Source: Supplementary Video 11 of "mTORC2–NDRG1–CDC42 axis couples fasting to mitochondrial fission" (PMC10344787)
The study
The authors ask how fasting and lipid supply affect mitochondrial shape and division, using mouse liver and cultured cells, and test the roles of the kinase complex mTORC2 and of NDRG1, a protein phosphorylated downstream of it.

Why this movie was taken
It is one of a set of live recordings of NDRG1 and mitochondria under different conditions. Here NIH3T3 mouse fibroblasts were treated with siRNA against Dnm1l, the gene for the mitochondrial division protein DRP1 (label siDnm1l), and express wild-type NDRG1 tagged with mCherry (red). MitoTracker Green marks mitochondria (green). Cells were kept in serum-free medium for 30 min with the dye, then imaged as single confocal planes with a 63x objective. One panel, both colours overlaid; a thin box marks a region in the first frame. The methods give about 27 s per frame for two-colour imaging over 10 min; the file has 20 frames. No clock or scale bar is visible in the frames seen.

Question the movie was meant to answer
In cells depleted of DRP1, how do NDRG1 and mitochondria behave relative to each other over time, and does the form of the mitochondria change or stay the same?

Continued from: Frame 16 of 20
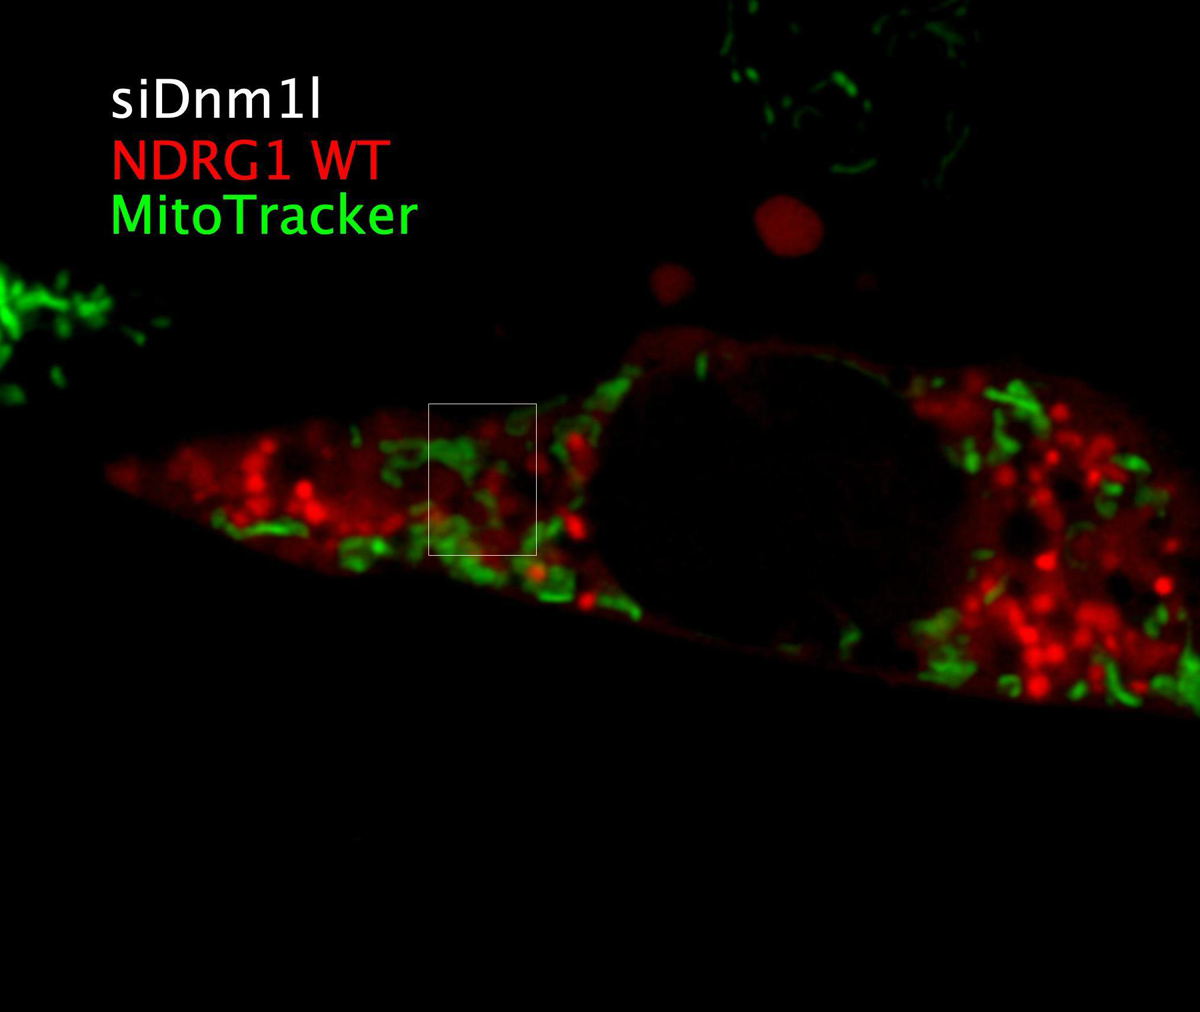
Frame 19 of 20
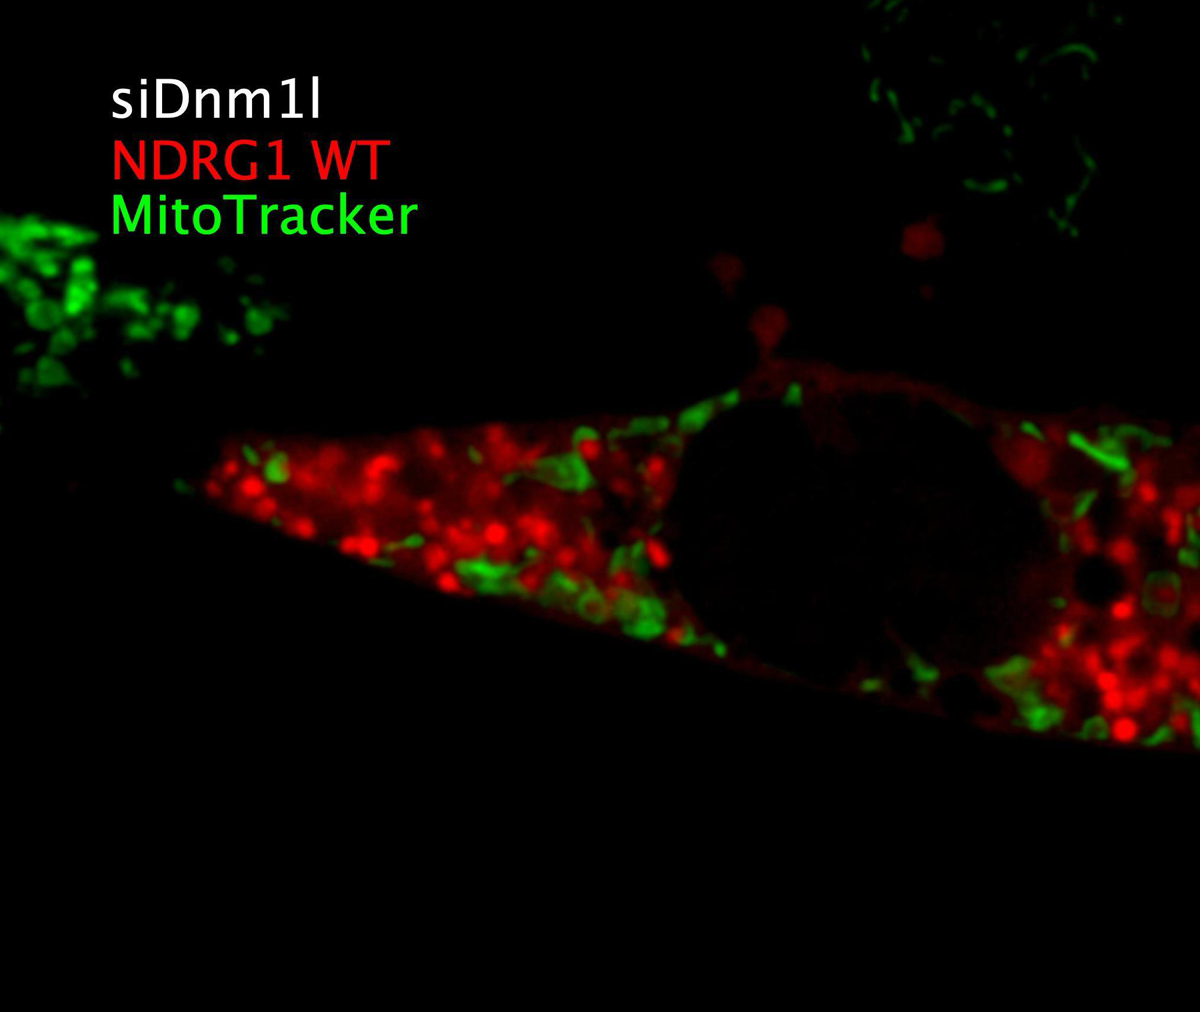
The mitochondria largely hold their form while NDRG1 bodies crowd against them, so contact again occurs without clear division. Beyond the nucleus, the faint C-shaped mitochondrion becomes a complete ring in outline around an NDRG1 body, and over the last half-minute the pair stays together. The ring could be a mitochondrion curled around the body, or one slice through a cup or shell; the dye alone cannot show whether it is closed. Along the lower flank toward the cell tip, the packed loops persist too, although the NDRG1 signal within them dims. The straight rod at the far upper flank of the nucleus also stays unbroken.

The arched mitochondrion now appears as a compact wedge while NDRG1 bodies fill the narrow end, either by folding up or because a different level of it is in focus. The detached tail below it stays separate and fades in the last frame. The long mitochondrion along the edge shortens only in the last frame, probably by leaving the plane.

One rounded NDRG1-positive body outside joins the cell by a neck in the last frame, next to a bulge of the cell edge, suggesting a membrane bleb. Similar bodies have floated past since the start, so one may merely have touched the cell. Blebbing, if real, could reflect cortical contraction or stress, which might also affect mitochondrial shape.

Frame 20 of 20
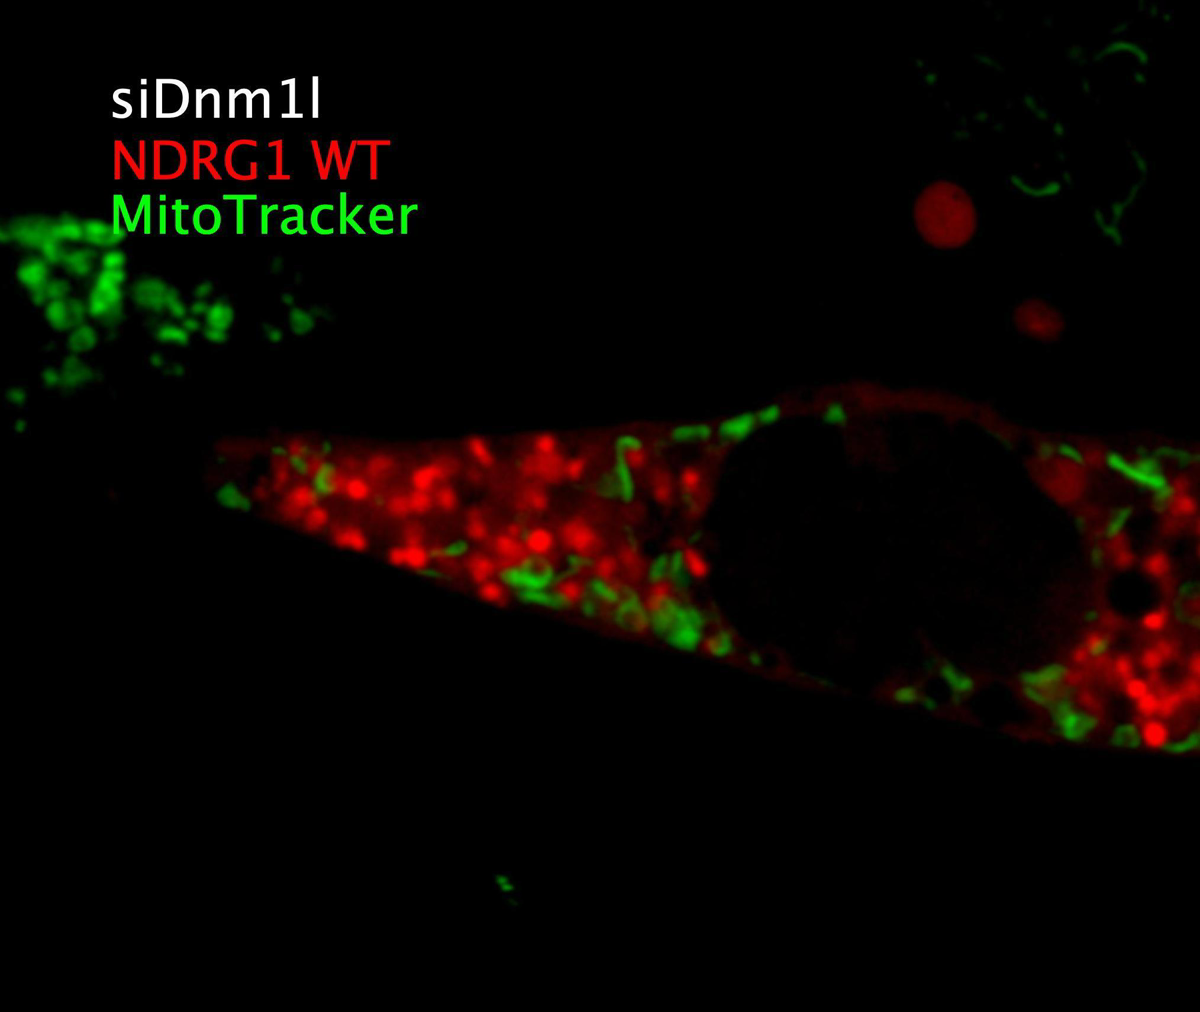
The mitochondria keep contacting NDRG1 bodies up to the end, and no contact is seen to end in a cut. The wedge left by the arched mitochondrion becomes a slender strand still hooked over the same NDRG1 body, its broad part left as a faint fringe. This is probably a folded or sheet-like mitochondrion cut at different levels, rather than real compaction within half a minute. Its detached tail is now a barely visible, separate streak. Along the lower flank, a ring appears at the top of a mitochondrial cluster around a faint NDRG1 signal, by curling or by a cup entering the plane, while the neighbouring loops persist.

The necked body is gone from the cell edge, and two rounded NDRG1-positive bodies lie free outside. It may have detached or retracted, or it may only have been passing, so stress remains a caveat. Neighbouring cells shift the same way but by different amounts, so stage drift explains most of this cell's displacement and migration cannot be read from it.

Overall, the clustered mitochondria rearrange but largely keep their form, consistent with NDRG1 contact continuing upstream of, or independently of, DRP1-mediated cutting. One tail has apparently come away from the arch, so division may be reduced rather than absent, and without a control in this movie a block cannot be proven.

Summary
NDRG1 probably rides on endosomes that meet mitochondria, while DRP1 supplies the ring that cuts them. Here DRP1 is depleted, and over about 8.5 min NDRG1 bodies keep touching mitochondria, usually without visible division. At the start, a mitochondrion in the boxed region arches over a dim NDRG1 body. By about 1.4 min (frame 4) its inner arm tapers, and by 2.7 min (frame 7) it is a fine tail. At about 3.2 min (frame 8) the tail separates from the arch. It stays a separate piece to the end, touching the network below at about 5.4–6.3 min (frames 13–15) before standing apart again and fading. Another pair of mitochondria is bridged only at about 3.6–4.5 min (frames 9–11), then parts again. Focus shifts throughout, most abruptly at 5.9–6.3 min (frames 14–15), when NDRG1 bodies vanish and return. Meanwhile looped and clustered mitochondria persist beside the nucleus, some held against NDRG1 bodies for 80 s or more (frames 13–16). By frame 20 the boxed mitochondrion is a slender strand, and NDRG1 bodies pack the narrow end. Mitochondria therefore bend and rearrange, with no progressive fragmentation of the visible network.

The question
The movie answers partly. NDRG1 bodies and mitochondria clearly stay neighbours: some contacts last a minute or more (frames 1–4 in the box, 13–16 along the lower nuclear flank), while the length of others is hidden by focus. Mitochondrial form changes in detail but largely keeps its clustered, looped character, and no contact is seen to end in a cut. This fits NDRG1 contact acting upstream of, or independently of, DRP1-mediated cutting. The best candidate for a division is the tail in the box: its gap survives several focus shifts, and no bright NDRG1 body marked it as it opened. An unseen thin neck is still possible. The second gap is better explained by a bridge leaving the plane. In the paper's companion control-siRNA movie, mitochondria are thin, and tubules beside an NDRG1 body in its boxed area seem to give way to short round pieces; in the companion DRP1-siRNA movie without NDRG1, long tubules barely change. Both comparisons agree with slow division here, but each is one cell. Crowding could explain some contacts, and without a DRP1 measurement, blocked division is not proven.

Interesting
A thin tail is drawn from a mitochondrial body and then apparently disconnects. Tension-driven tail-autotomy fission looks like this, and DRP1 knockdown reduces it strongly without abolishing it (PMC10998583). This could be a residual event of that kind; my confidence is moderate that the pieces are separate and low about the cause. Fast z-stacks with labelled DRP1 would test it.

Mitochondria form rings; one goes from a C-shape to a ring around an NDRG1 body (frames 14–19). This could mean a cup enclosing an endosome, or a tubule curling when it cannot divide. I am confident of the ring profiles but not of enclosure. Rapid z-stacks or correlative electron microscopy would show it, and restoring DRP1 would test dependence.

Neighbouring cells without visible NDRG1-mCherry differ: one has short, thin rods and threads, while another, which drifts into view from about frame 12, shows swollen-looking, rounded mitochondria. Uneven knockdown, stress or focus could explain this; my confidence is low. Per-cell DRP1 staining with a membrane-potential dye would separate these, and comparing transfected with untransfected cells would test whether NDRG1 expression matters.

Rounded NDRG1-positive bodies lie outside the cell from the first frame, so the later bleb-like body cannot account for all of them. Most lack mitochondrial dye, but one in frame 18 contains some. They could be shed blebs or debris from dying cells; my confidence in their origin is low. A membrane dye, annexin V and a myosin inhibitor would help distinguish these.

